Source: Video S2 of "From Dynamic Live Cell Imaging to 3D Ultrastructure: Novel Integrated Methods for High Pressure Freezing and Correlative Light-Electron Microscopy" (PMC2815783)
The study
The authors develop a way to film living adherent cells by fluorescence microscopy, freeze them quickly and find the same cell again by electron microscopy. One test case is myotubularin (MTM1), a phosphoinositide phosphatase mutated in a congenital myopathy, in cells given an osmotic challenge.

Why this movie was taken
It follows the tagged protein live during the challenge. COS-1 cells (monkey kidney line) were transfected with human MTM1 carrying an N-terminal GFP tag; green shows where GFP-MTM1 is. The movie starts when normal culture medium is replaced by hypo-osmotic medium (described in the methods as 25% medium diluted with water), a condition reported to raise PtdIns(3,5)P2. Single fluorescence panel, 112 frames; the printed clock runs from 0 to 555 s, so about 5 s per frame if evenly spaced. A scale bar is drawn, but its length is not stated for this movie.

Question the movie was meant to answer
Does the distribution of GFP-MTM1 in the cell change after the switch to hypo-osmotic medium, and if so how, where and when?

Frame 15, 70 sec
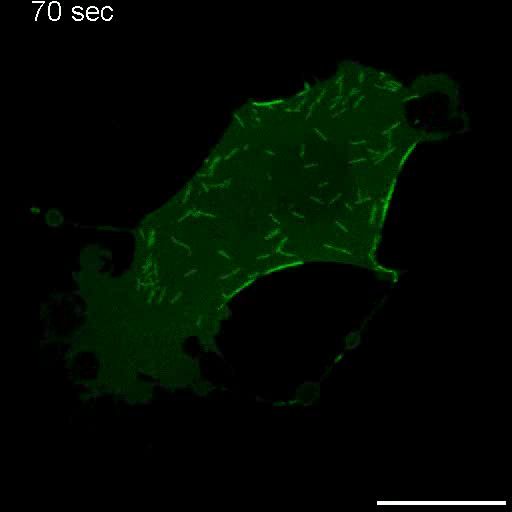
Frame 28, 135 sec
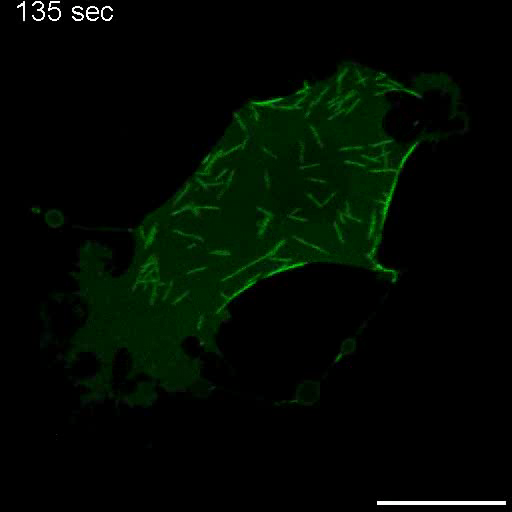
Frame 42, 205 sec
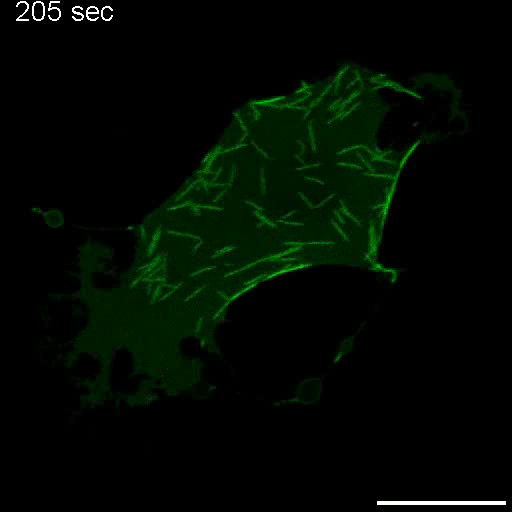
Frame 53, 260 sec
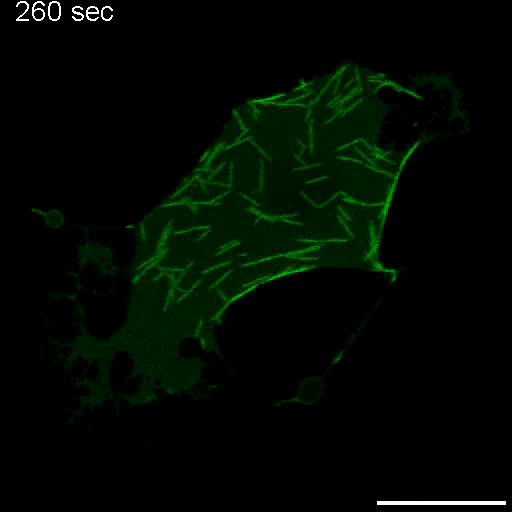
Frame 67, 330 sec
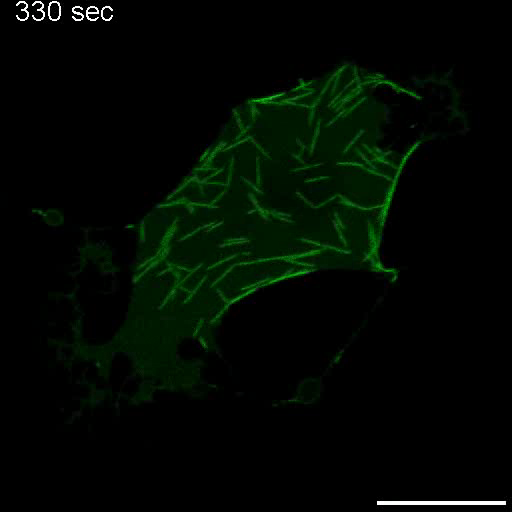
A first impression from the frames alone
A straight MTM1 rod appears to buckle into a wavy shape while its neighbours stay straight. Seen: a short upright rod looks straight from about 60 to 125 s. From about 140-155 s the structure there is S-shaped, with its lower end close to a horizontal rod, and it stays wavy for minutes. Inference: if the rod kept elongating with both ends held, growth would buckle it. That would mean growth can generate compressive force and that rods are flexible below some force. Two short rods meeting at angles could look the same.

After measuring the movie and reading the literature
A growing protein needle bends after touching another
In one cell placed in dilute medium, one straight needle of the protein myotubularin grew up to a second needle and within about 30 seconds bent into an S and then a zigzag, perhaps because its own growth pushed it, though a second unresolved needle at the kink cannot be ruled out.

What cannot be settled comes first: this is one clean event in one cell, no force was measured, and the kink is too small to prove that a single needle runs through it.

Hypo-osmotic medium makes GFP-myotubularin form needles under the plasma membrane, which the authors regard as probable oligomers. The first reader picked one needle over the nucleus that seems to go from straight to wavy.

That change is real. From 50 to 125 s the needle is straight (rms deviation 0.17 px) and lengthens at about 0.15 px/s. The gap to a nearly horizontal needle appears to close at about frames 23-27, although that needle's own growing tip blurs the timing. From frame 27 the lower half shifts sideways; an S is clear by frames 31-33 and a zigzag by about frame 40. Between fixed rows the contour rises from 1.00 to 1.08-1.10 times the end distance by frames 45-55, then varies from 1.05 to 1.10; straight controls stay at 1.00-1.01. The horizontal needle barely moves, drift is at most 0.4 px, and the bend spans codec refreshes. The reader's refutation test is not met.

Growth-driven buckling is the best account of the early phase: straight, contact, then sideways motion of one ridge. The end load is inferred. The upper tip keeps its height but hooks left; membrane attachment might hold it.

The later phase counts against a simple elastic rod. From about frame 36-38 a spur extends past the kink and brightens, signal partly returns at the old straight position, and total signal more than doubles from the early straight phase. The lower arm ends straight with a free upper end. The zigzag has become two arms at a hinge: a split bundle, a break, or a second needle. Of three bent assemblies followed here, the other two form where two needles meet; one lets go at frame 58 and the other straightens. A census found no rise in bent branches in this movie. I did not count needles that touch without bending.

None of three other movies gives a clear repeat: S3 is too noisy to follow one needle, S4 has too few, S1 does not test it. Fig. S3 shows bent needles without comment. Buckling of compressed microtubules is well known (PMC3187798), and enzyme filaments that fuse and twist have been filmed (PMC6220823). What remains new is one possible case of familiar mechanics, in an overexpressed protein whose needles the GFP tag enhances.

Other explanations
1. Two short needles meeting at an angle, one hidden in or arriving at the lower arm (about 0.35). For: spur from frame 36-38, final straight lower arm, rise in total signal, and 2 of 3 followed bent assemblies in this cell: arch A (two rods meet at frames 29-31, kink sag 0.5 to 10.9 px over frames 30-54, left arm released and swung at frame 58) and arch B (two rods join near frames 47-48, then straighten, L/E 1.066 at frame 60 to 1.002 at 76); the V below the target also forms from two rods. Against: in frames 28-35 one ridge moves sideways and the straight track at y=157 empties. 2. Bending by cortex, membrane or nuclear movement during swelling, without end load (about 0.10). For: nearby rods rotate and cell edges retract. Against: the horizontal rod is stationary and control rods stay straight. 3. Tilt, drift or compression artefact (about 0.05). Against: 4-5 px lateral displacement for minutes across codec refreshes, drift at most 0.4 px; tilt alone cannot make an in-plane S.

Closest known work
PMC3187798 (opened in passages) is nearest in mechanics: microtubules buckle under compression, in higher modes in cells because of lateral support; a different polymer. PMC6220823 (opened in passages) is nearest in material: live IMPDH/CTPS enzyme filaments elongate, fuse side-by-side or end-to-end, circularise and twist; no growth against an obstacle in the passages read. PMC2815783 (source, opened): same needles and bent stills, no bending event. PMC6510852 (abstract only): theory of buckling in a growing rod on a foundation. PMC3469422 and other MTM1 papers (search openings only): nothing on needle mechanics seen. Left as new: one filmed straight-to-bent event in a myotubularin needle after contact.

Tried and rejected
Free-end tracing loses the lower tip at the y=160 block edge, so its contour jumps (e.g. frames 29 and 40) were not used as growth. Tracing down to y=165 follows the horizontal rod before contact, so its early ratios are inflated. Arches A and B were tested as further buckling cases and rejected as clean ones because both form from two rods; some arch B traces (frames 84, 88) look like hops to a neighbouring rod. An automatic census of curved branches showed no rise in S2 (0.06-0.17), which does not support bending becoming common as needles grow, and appears noise-dominated in S3 (0.32-0.56). The length measure of the rod near x=265 saturates at the window and was discarded.

